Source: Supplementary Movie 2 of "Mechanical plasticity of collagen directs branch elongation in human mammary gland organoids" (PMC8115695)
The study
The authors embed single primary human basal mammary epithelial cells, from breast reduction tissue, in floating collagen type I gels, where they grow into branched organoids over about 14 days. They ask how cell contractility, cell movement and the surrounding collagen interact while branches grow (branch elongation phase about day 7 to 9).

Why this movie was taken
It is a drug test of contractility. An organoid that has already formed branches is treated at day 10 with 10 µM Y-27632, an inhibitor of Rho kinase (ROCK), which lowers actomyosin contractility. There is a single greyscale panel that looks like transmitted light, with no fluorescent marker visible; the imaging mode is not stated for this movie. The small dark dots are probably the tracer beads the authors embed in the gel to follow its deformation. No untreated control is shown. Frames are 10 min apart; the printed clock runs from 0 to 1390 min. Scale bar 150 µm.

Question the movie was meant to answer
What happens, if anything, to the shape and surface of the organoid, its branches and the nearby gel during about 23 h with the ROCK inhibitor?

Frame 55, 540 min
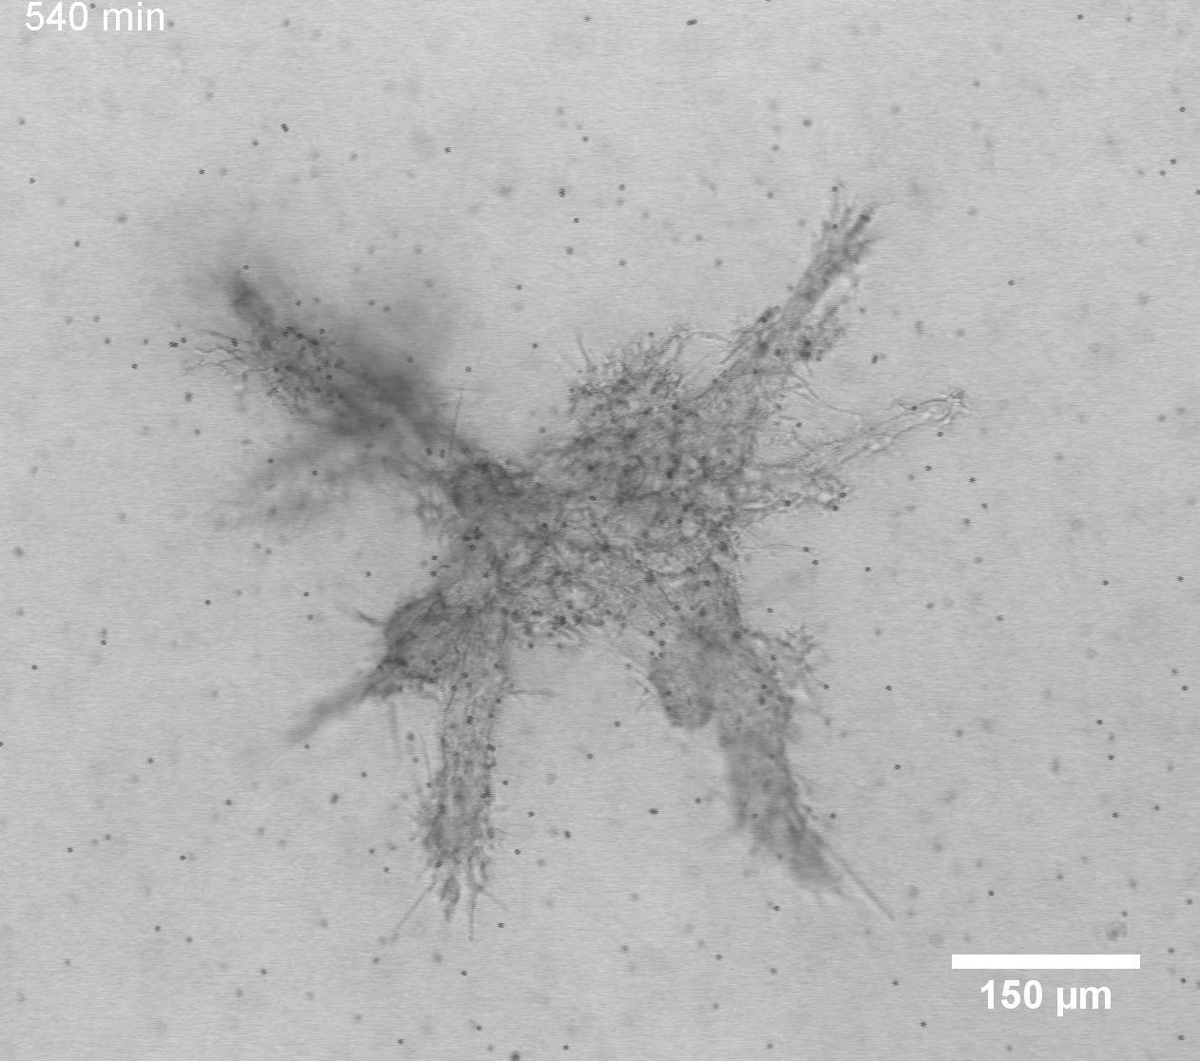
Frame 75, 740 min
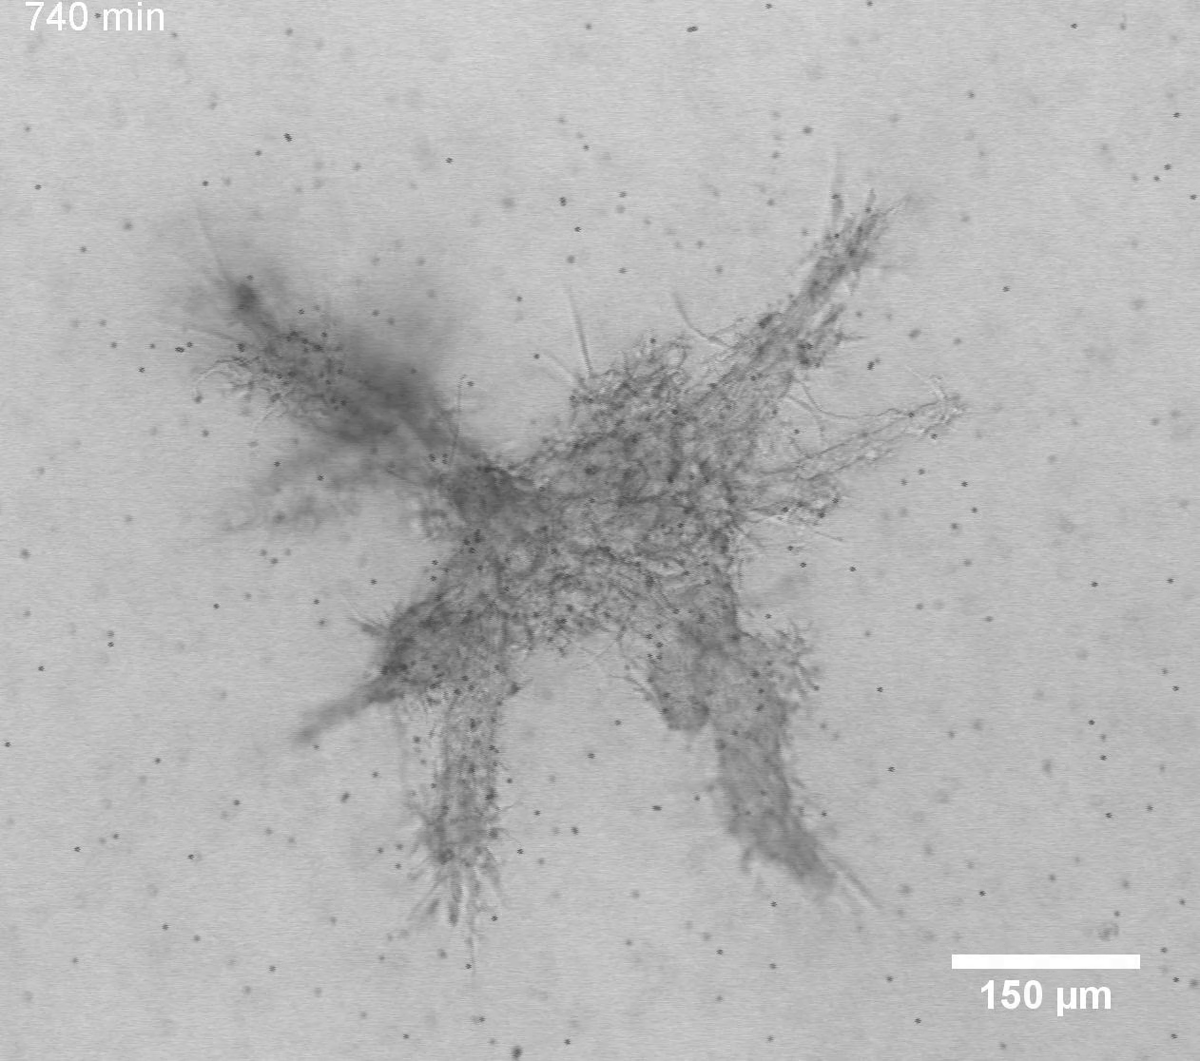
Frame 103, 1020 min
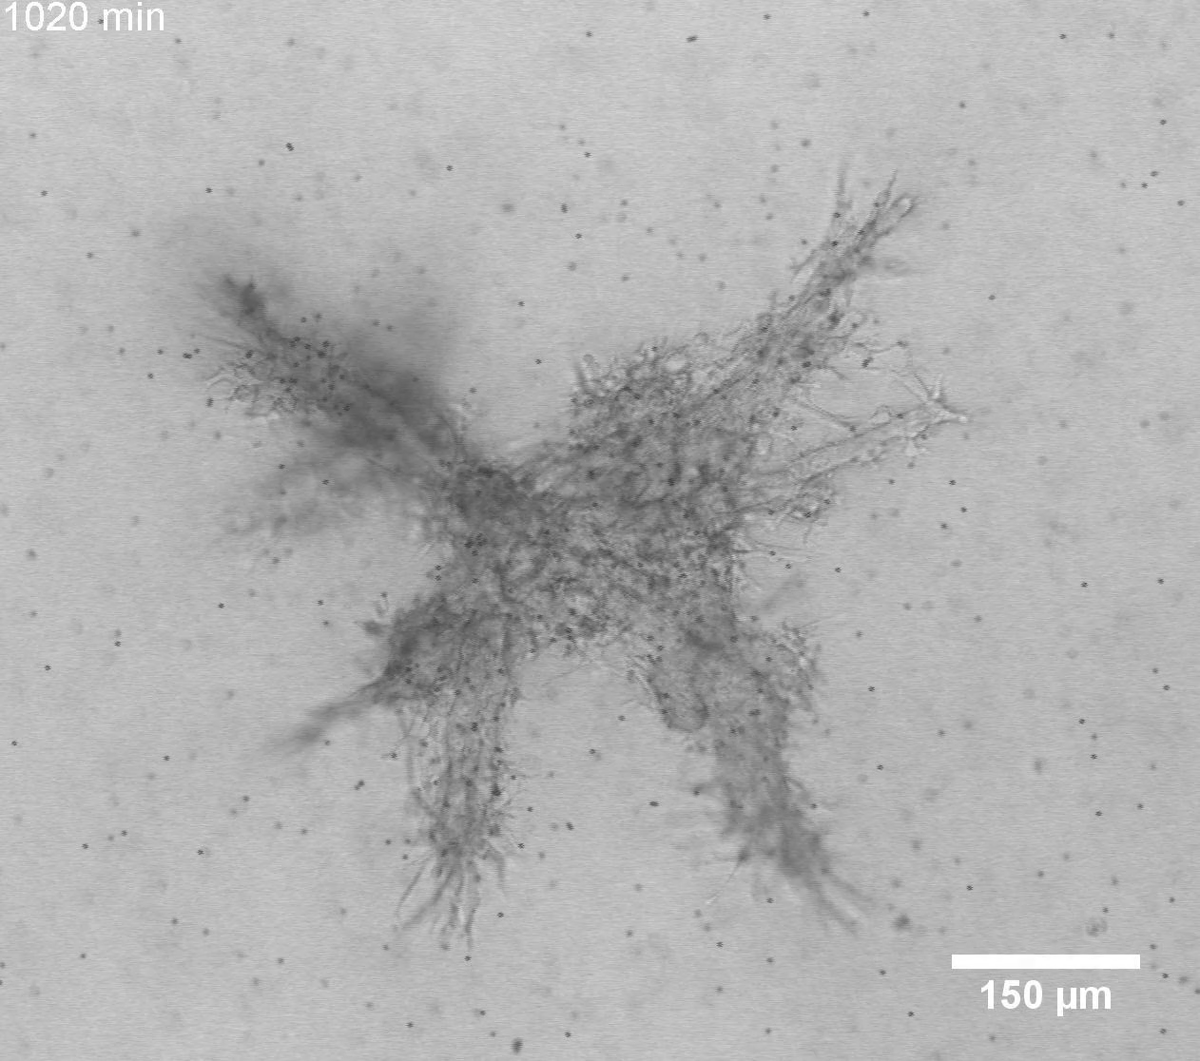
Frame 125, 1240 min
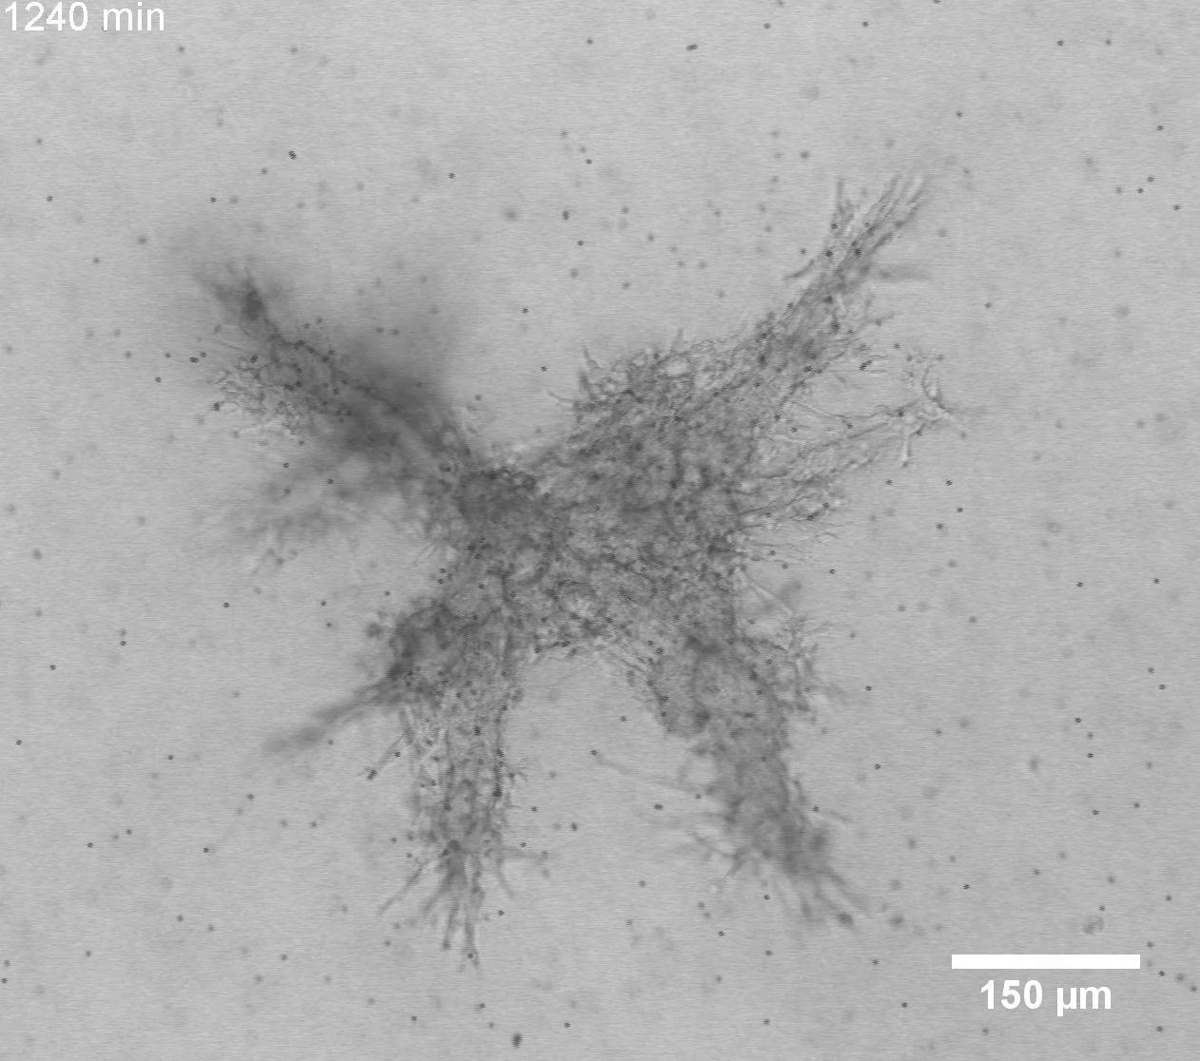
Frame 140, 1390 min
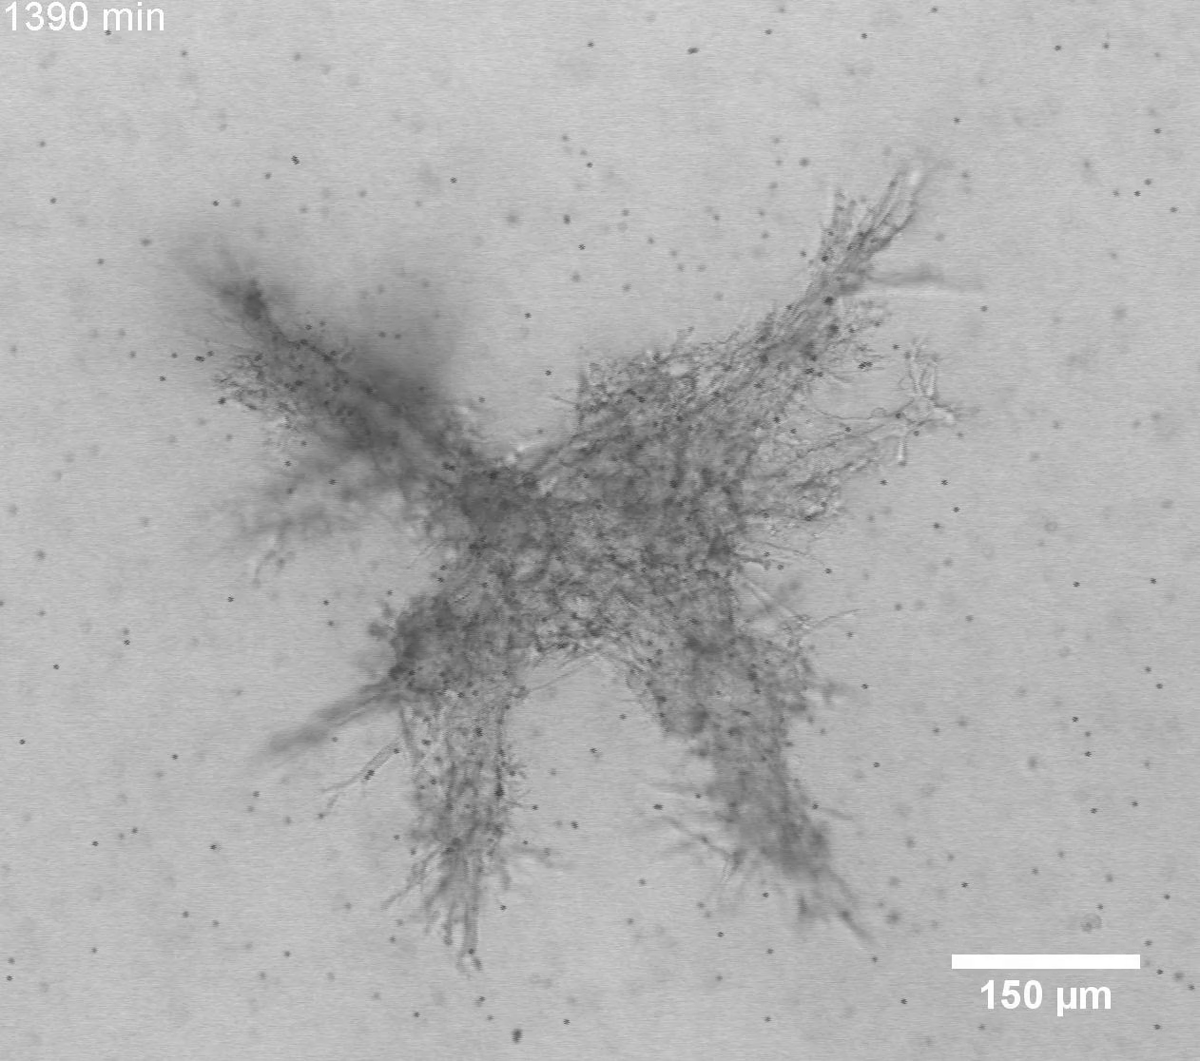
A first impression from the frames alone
Strands from one lobe grow parallel to the neighbouring branch and the two bodies begin to merge. Seen: from about 430 to 540 min thin straight strands hang from the lower left lobe and run alongside the downward branch, not radially away from the lobe. They persist, multiply, and by about 1070 min fill much of the cleft, so the downward branch looks broader and multi-stranded. Inference: collagen aligned earlier by the downward branch probably guides cells from the adjacent lobe, so a branch could thicken by recruitment from its neighbour instead of by growth at its tip. Superposition at different depths could mimic this.

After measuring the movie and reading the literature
Drug-treated organoid partly fills a gap between branches
In one branched human breast organoid whose contraction machinery was inhibited, thin strands grew from one lobe and from the facing branch and partly filled the gap between them, but nothing shows that the two parts fuse or that cells move from one into the other.

What cannot be tested comes first: this movie is one greyscale plane without collagen, membrane or nuclear labels, and none of the four other movies opened uses the inhibitor. Fusion, fibre guidance and cell transfer are therefore untested. The count is one cleft, in one organoid, with one strand fitted.

Blocking Rho kinase lets cells sprout. The question was whether sprouts from a lobe follow the neighbouring branch and join it.

The strand is real. From frames 28-36 it leaves the lobe's lower edge, 5-7 µm wide, and reaches some 60-70 µm by frame 76. It lies 9-14 degrees from the branch axis. The cleft darkens threefold; a matched area on the branch's free side hardly changes, so illumination or focus is an unlikely cause.

Several measurements go against merging by recruitment. Filling is two-sided: the branch grows its own protrusions in the lower cleft from frames 30-40, and the strand reaches them, in projection, near frames 76-85. Parallel order fades: by frames 100-139 struts from the same corner run about 41-55 degrees away from the branch. The gel itself moves in: strand 8.8 px, nearest bead 9.1 px, a farther bead 19.4 px. The original branch body widens only from 50 to 58.5 px.

Two measurements go against my own reading of undirected sprouting. At the strand's root the lobe surface points +31 to +41 degrees, whereas the strand points +6 to +10, nearer the branch axis; only the average edge direction (+3 to +16) fits square sprouting. And the branch's free side fills far less than the cleft, so the cleft is favoured. Collagen guidance is thus possible: the paper measures aligned fibres at branch sides in untreated organoids, and single cells follow fibres under ROCK/MLCK inhibition.

I still prefer sprouting over the surface, which the authors report along stalks, made conspicuous where two sprouting surfaces face each other in a converging gel. Other angles of this organoid gain strands too, in other directions. Fig. S1k shows this organoid but enlarges a different branch; I found no mention of cleft bridging in what I read. Earlier work on such organoids reports loss of cell-cell adhesion under continued inhibitor. What remains new is one two-sided cleft filling and one near-parallel strand.

A decisive test needs confocal stacks with collagen and nuclear labels, asking whether strands touch the branch, follow fibres and carry nuclei across.

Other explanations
1. Collagen guidance along the neighbour branch (~20% as the main cause). FOR: strand 9-14 deg from the branch axis while the root normal is 35-45 deg from it; the paper plots alignment ~0.82 at branch sides against ~0.34 in control gel (read by eye); HT-1080 protrusions follow fibres under Y-27632/ML-7. AGAINST: 1 strand; later struts from the same corner diverge; no collagen image. The paper argues the cage prevents invasion at branch sides.
2. Recruitment of lobe cells into the branch, or true merging (~5%). FOR: contact in projection by frames 76-85. AGAINST: no nuclear or membrane label, gaps stay visible, branch body widens only 50 to 58.5 px, filling also starts from the branch side.
3. Different depths, strand and branch never touching (~25%; can hold together with any of these). FOR: the strand looks soft at first, later struts cross it undeflected, lobe tail out of focus. AGAINST: lateral shift equals that of a nearby bead; weak, since whole gel layers move together. Strand FWHM does not change steadily (8.7 to 6.7 px).
4. Gel contraction alone: rejected as sole cause; it moves things by ~9-19 px but does not make new strands. It may contribute to the darkening, because compression packs existing material.
5. Focus or illumination drift: unlikely (matched area stable).
6. Tensed collagen bundle rather than cell: unlikely, not excluded.

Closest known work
Nearest: PMC8115695 (source, opened): same organoid, protrusions along stalks under Y-27632. Left as new: only that one cleft fills from both sides and that one early strand runs near-parallel to the neighbour.
PMC4582177 (opened, passages): same type of human organoid; continuous Y-27632 after day 5 dissolves cell-cell adhesion and perturbs morphogenesis; higher doses give star-like structures; its 'merged' structures come from differently labelled seeded cells. No strands between neighbouring branches in the passages read.
PMC5662575 (opened, passages): HT-1080 protrusions follow aligned fibres under Y-27632 plus ML-7, with more protrusions. Same guidance idea; single cells on 2D scaffolds.
PMC10112963 (opened, passages): mouse mammary cells protrude toward a nascent bifurcation cleft; their protrusions do not enter matrix; some branching persists with Y-27632. Similar geometry, no gel-crossing strands.
PMC3720598, PMC3972096 (search results only): collagen arrangement and mammary branch orientation. PMC10903482 (search result only): cell movement in mammary organoids.
Six searches found no report of a branch thickened by strands from a neighbour; absence from six searches is weak evidence.

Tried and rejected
Branch-body widening as evidence of recruitment: only 50 to 58.5 px. Ridge order of the whole cleft: high early, lower later. Strand tip from Gaussian fits: rejected, it caught branch-side material at y 798 already in frame 40; profile contrast used instead, whose last row (y 792-802) is likewise raised from frame 20 by that material and was ignored. A separate row-by-row ridge trace gave scattered tilts (0 to +29 deg) over short stretches and was replaced by the Gaussian fits. First drift attempt failed on a software argument, rerun in a check. The contrast null has a heavy tail from beads, so single segments are not significant; continuity in space and time carries the claim. Lobe-edge normal depends on method (+3 to +16 overall, +22 to +41 at the root), so geometry neither proves nor excludes guidance. No depth, collagen or cell-transfer test is possible.

